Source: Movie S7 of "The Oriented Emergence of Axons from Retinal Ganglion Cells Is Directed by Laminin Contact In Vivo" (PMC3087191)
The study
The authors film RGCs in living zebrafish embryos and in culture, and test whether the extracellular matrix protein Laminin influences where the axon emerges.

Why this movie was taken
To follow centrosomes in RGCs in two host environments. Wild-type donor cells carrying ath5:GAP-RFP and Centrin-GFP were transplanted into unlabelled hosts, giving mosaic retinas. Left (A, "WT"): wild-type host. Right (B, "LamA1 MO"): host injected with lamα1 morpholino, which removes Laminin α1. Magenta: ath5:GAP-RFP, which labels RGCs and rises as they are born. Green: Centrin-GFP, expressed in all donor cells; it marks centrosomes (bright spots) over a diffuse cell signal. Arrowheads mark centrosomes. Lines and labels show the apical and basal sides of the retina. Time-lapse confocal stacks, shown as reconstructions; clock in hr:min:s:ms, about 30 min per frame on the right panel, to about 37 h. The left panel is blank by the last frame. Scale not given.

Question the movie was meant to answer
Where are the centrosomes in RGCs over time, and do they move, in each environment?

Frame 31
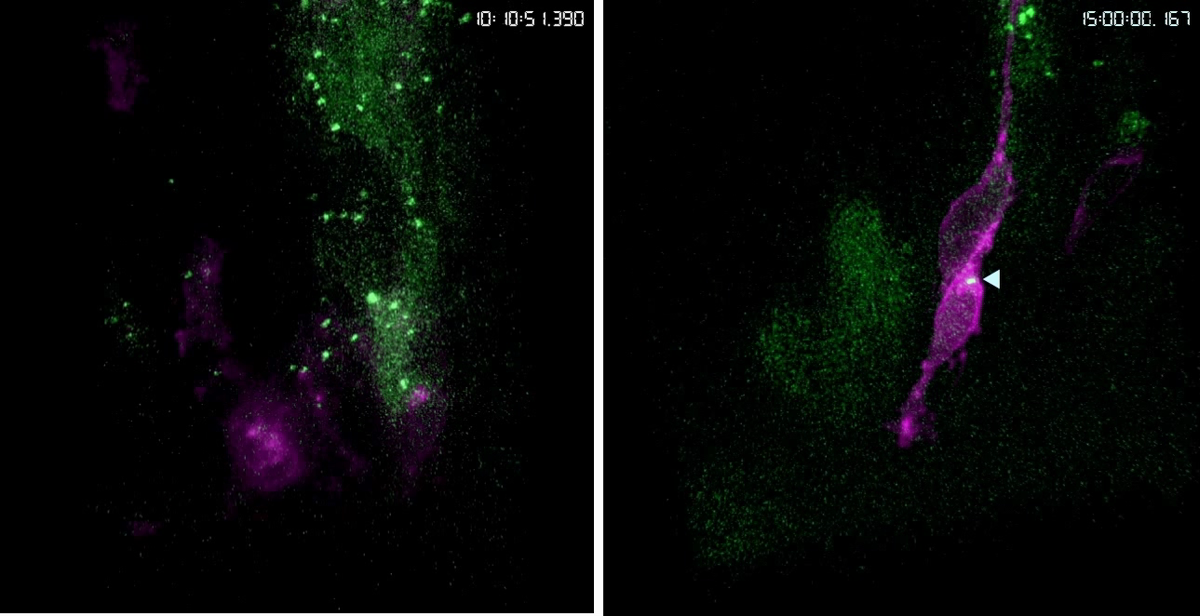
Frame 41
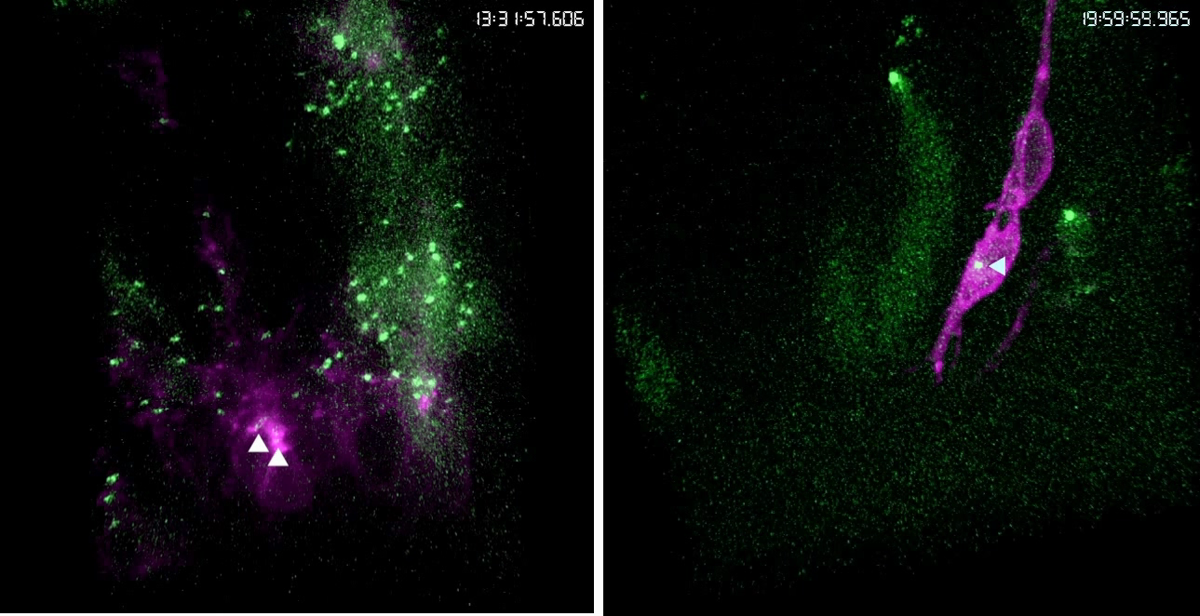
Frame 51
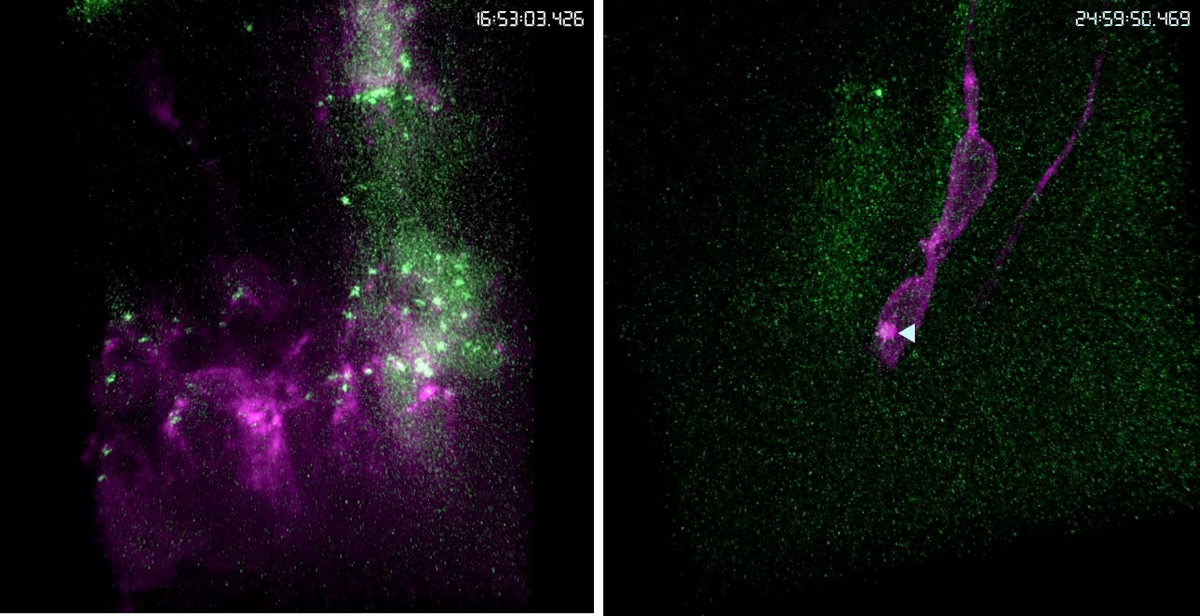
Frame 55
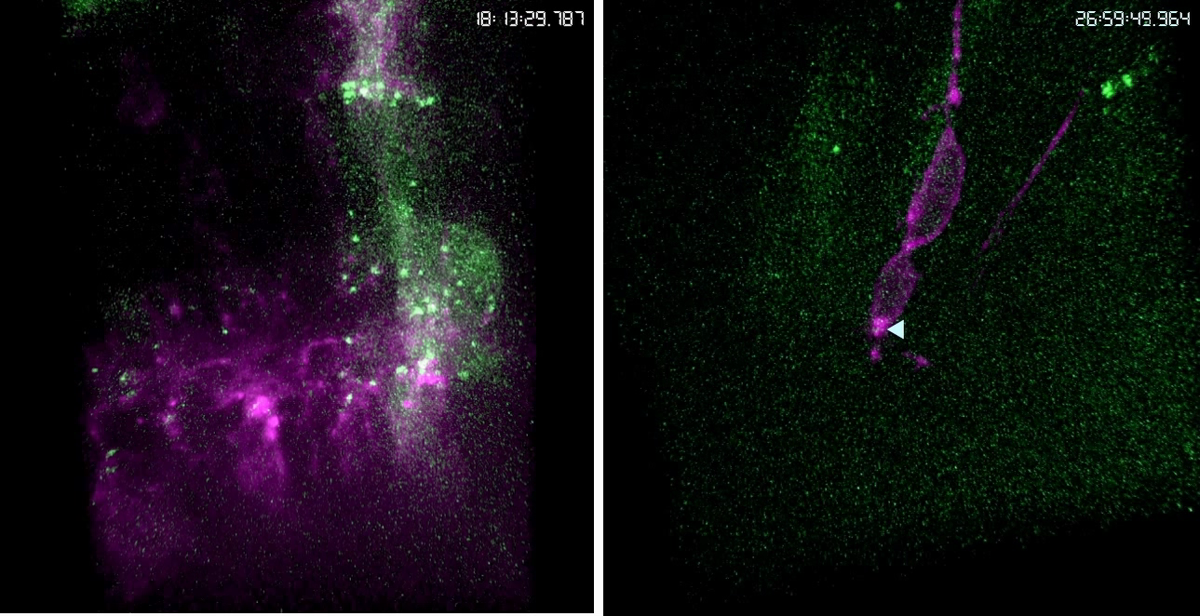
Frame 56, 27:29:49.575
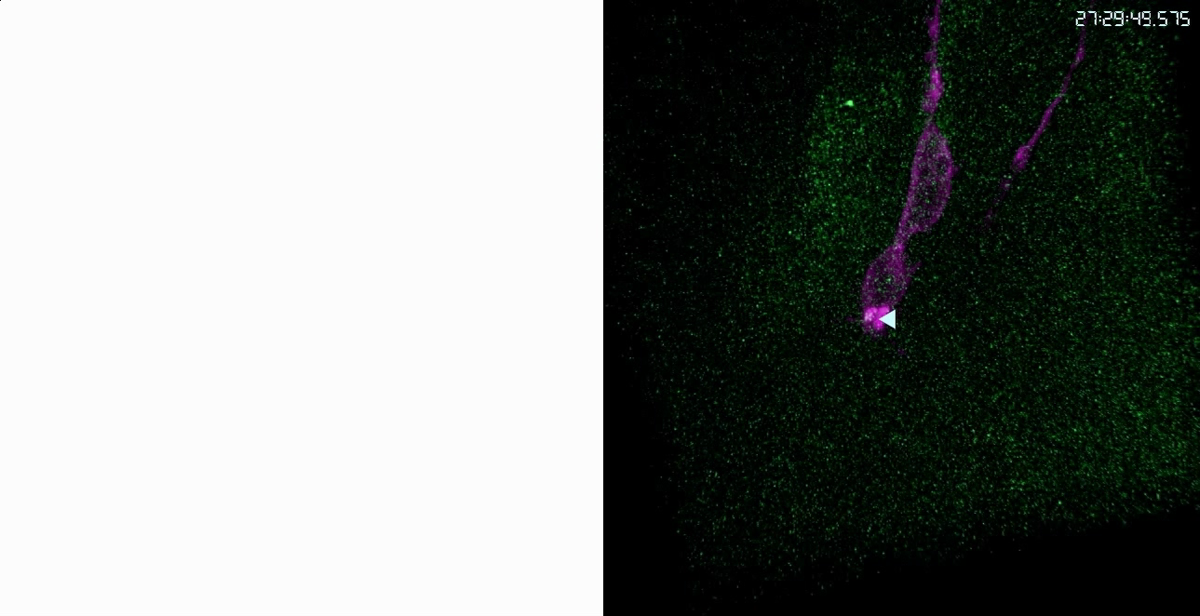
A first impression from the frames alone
The soma's GAP-RFP filling clears as the centrosome crosses to the basal pole. In the frames, GAP-RFP fills the basal soma at 21 h with the Centrin-GFP spot in its apical half. By 22 h the soma is an outlined, dim, nucleus-like compartment, with the spot and bright GAP-RFP gathered basally. One reorganisation could explain both changes: a nucleus moving apically, or the centrosome drawing Golgi and endosomes with it. The centrosome may therefore be displaced by the nucleus or carry organelles, rather than travel alone. The timing is seen; the cause is inference.

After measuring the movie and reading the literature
Centrosome and membrane cluster change sides near-together
In one young retinal neuron growing without Laminin, the centrosome and a bright internal membrane cluster moved from one side of the presumed nucleus to the other, with most of the cluster trailing in one frame, and returned together hours later.

This concerns one cell: a newborn retinal ganglion cell in a host without Laminin α1. Three needed tests could not be run (nuclear marker, organelle marker, single z-planes), so cause and identity stay open.

The first reader saw the soma's membrane label clear as the centrosome crossed. A real change is there. Between frames 43 and 44 the Centrin spot goes from 35 to 104 px from the apical neck. Bright GAP-RFP is 99% in the apical part at 43 and 86-95% in the basal part at 45-46.

'Clearing' overstates it. A dim oval basal to a bright cap was already present at frames 26-31. The cell then went through a brighter interval, peaking at frame 40, and was fading before the centrosome crossed. The neighbour is equally bright at 43 and 47 but dips between, so part of the dimming may be rendering or depth.

What holds better is that bright membrane stays near the centrosome. Against other cytoplasm only, with the dimmest region removed, the ring round the spot is brighter in 27 of 27 frames. Three cultured cells in two movies, and the wild-type panel, show such enrichment too, so it is not peculiar to Laminin loss. On the way back, the largest bright mass is within 11 px of the spot in 14 of 14 frames, 58-71, sliding along the side of the oval. Some spots there are weak enough for bleed-through to matter.

Evidence against a tidy joint move: at frame 44 the spot is basal but the bright red is still spread along the cell, and within the basal period positions correlate only at 0.44. That fits membrane trailing the centrosome, but it is one frame.

Could the nucleus do it? The oval does shift the opposite way on both passages. On the first, the shift is 15-36 px, largely undone by frame 45, against 69-90 px for the spot. So it may contribute, but is unlikely to be the whole cause. Rolling of nucleus and centrosome together is not excluded.

The paper reports the centrosome's trip to the basal side and back, and Figure 4Eii pictures this cell on both sides of the event. Its model, Figure 8, draws only the centrosome. Repositioning of Golgi and endosomes with the centrosome is established elsewhere, and cilia in wild-type RGC neuroblasts also move. What remains new is small: in one cell lacking the Laminin cue, a membrane compartment goes with the wandering centrosome. I infer Golgi or recycling endosome; no marker shows it.

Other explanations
1. Nucleus moves and displaces the centrosome: 0.1 as sole cause, 0.35 as contributor. For: the dim oval moves opposite to the spot both times: 36 px towards the neck at 43-44, and from 0.43 to 0.64 of soma height over 62-66 as the spot rises. Against: by the tip reference it moves only 15 px, it is mostly back by the neck reference at 45 (+77, +41, +65), and the spot moves 69-90 px. The dim-region measure is itself affected by where the bright mass lies.
2. Nucleus with attached centrosome and membrane rolls as one: 0.2. For: the mass slides along the side of the oval at 64-66. Against: spot and mass separated at 44. Rotation is not testable on a featureless nucleus without z.
3. Brightness, depth or rendering: 0.5 for the dimming part, 0.05 for the side-swap. For: median red peaks at 40 then falls before crossing; neighbour dips at 44-45. Against: neighbour equal at 43 and 47; clumps change sides.
4. Centrosome moves alone; co-location is cytoplasmic space or bleed-through: 0.12. For: frame 44; weak spots at 58-66. Against: other cytoplasm is dimmer in 27/27 frames; green is low at other red clumps.
5. Sick cell: 0.1. Against: neurites extended for hours after.

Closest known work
Nearest opened: PMC3087191 (source, passages and figures): the same cell and the same centrosome crossing and return. Left as new: only that GAP-RFP-rich membrane accompanies it, trailing at one frame.
PMC6713163 (Golgi ribbon review, passages opened): Golgi and recycling endosomes are pericentrosomal, dynein-dependent, and reposition with the centrosome, with Golgi membranes transferring to the other side of the nucleus in migrating cells. Same general rule; differs in cell type and absence of Laminin loss.
PMC4823885 (Lepanto 2016, passages opened): wild-type zebrafish RGC neuroblast cilia change position between apical retraction and dendrite formation; compared by its authors with centrosome movement after Laminin α1 knockdown. No pericentrosomal membrane described in the passages read.
PMC1636330 (Zolessi 2006, passages opened): same markers, wild type, centrosome stays at the apical process tip in 20/20 cells.
PMC4231986 (abstract only): cortical neurons reorient centrosome and Golgi together.
PMC7290758 (abstract only): Golgi-centrosome association varies with the cell cycle.

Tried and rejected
One-dimensional minimum for the nucleus picked process ends before frame 44; replaced by a 2D dark region. Automatic spot finding failed at frame 42 and was fixed by hand to (999,255). Angle test in S9: mean cosine 0.37, shifted null maximum 0.19, 59% of frames within 45 degrees; segmentation took in neurites, so it is weak support. The headline r=0.94 is rejected as strong evidence because it drops to 0.78 and 0.44 within epochs. My first wording, that the two switch sides together, was narrowed because of frame 44.
Cannot be run here: nuclear rotation, lead/lag faster than 30 min, single z-planes, organelle identity. Tissue drift was not removed; neck and tip were placed by hand, and the neck-tip distance falls 153 to 115 px over 43-47.

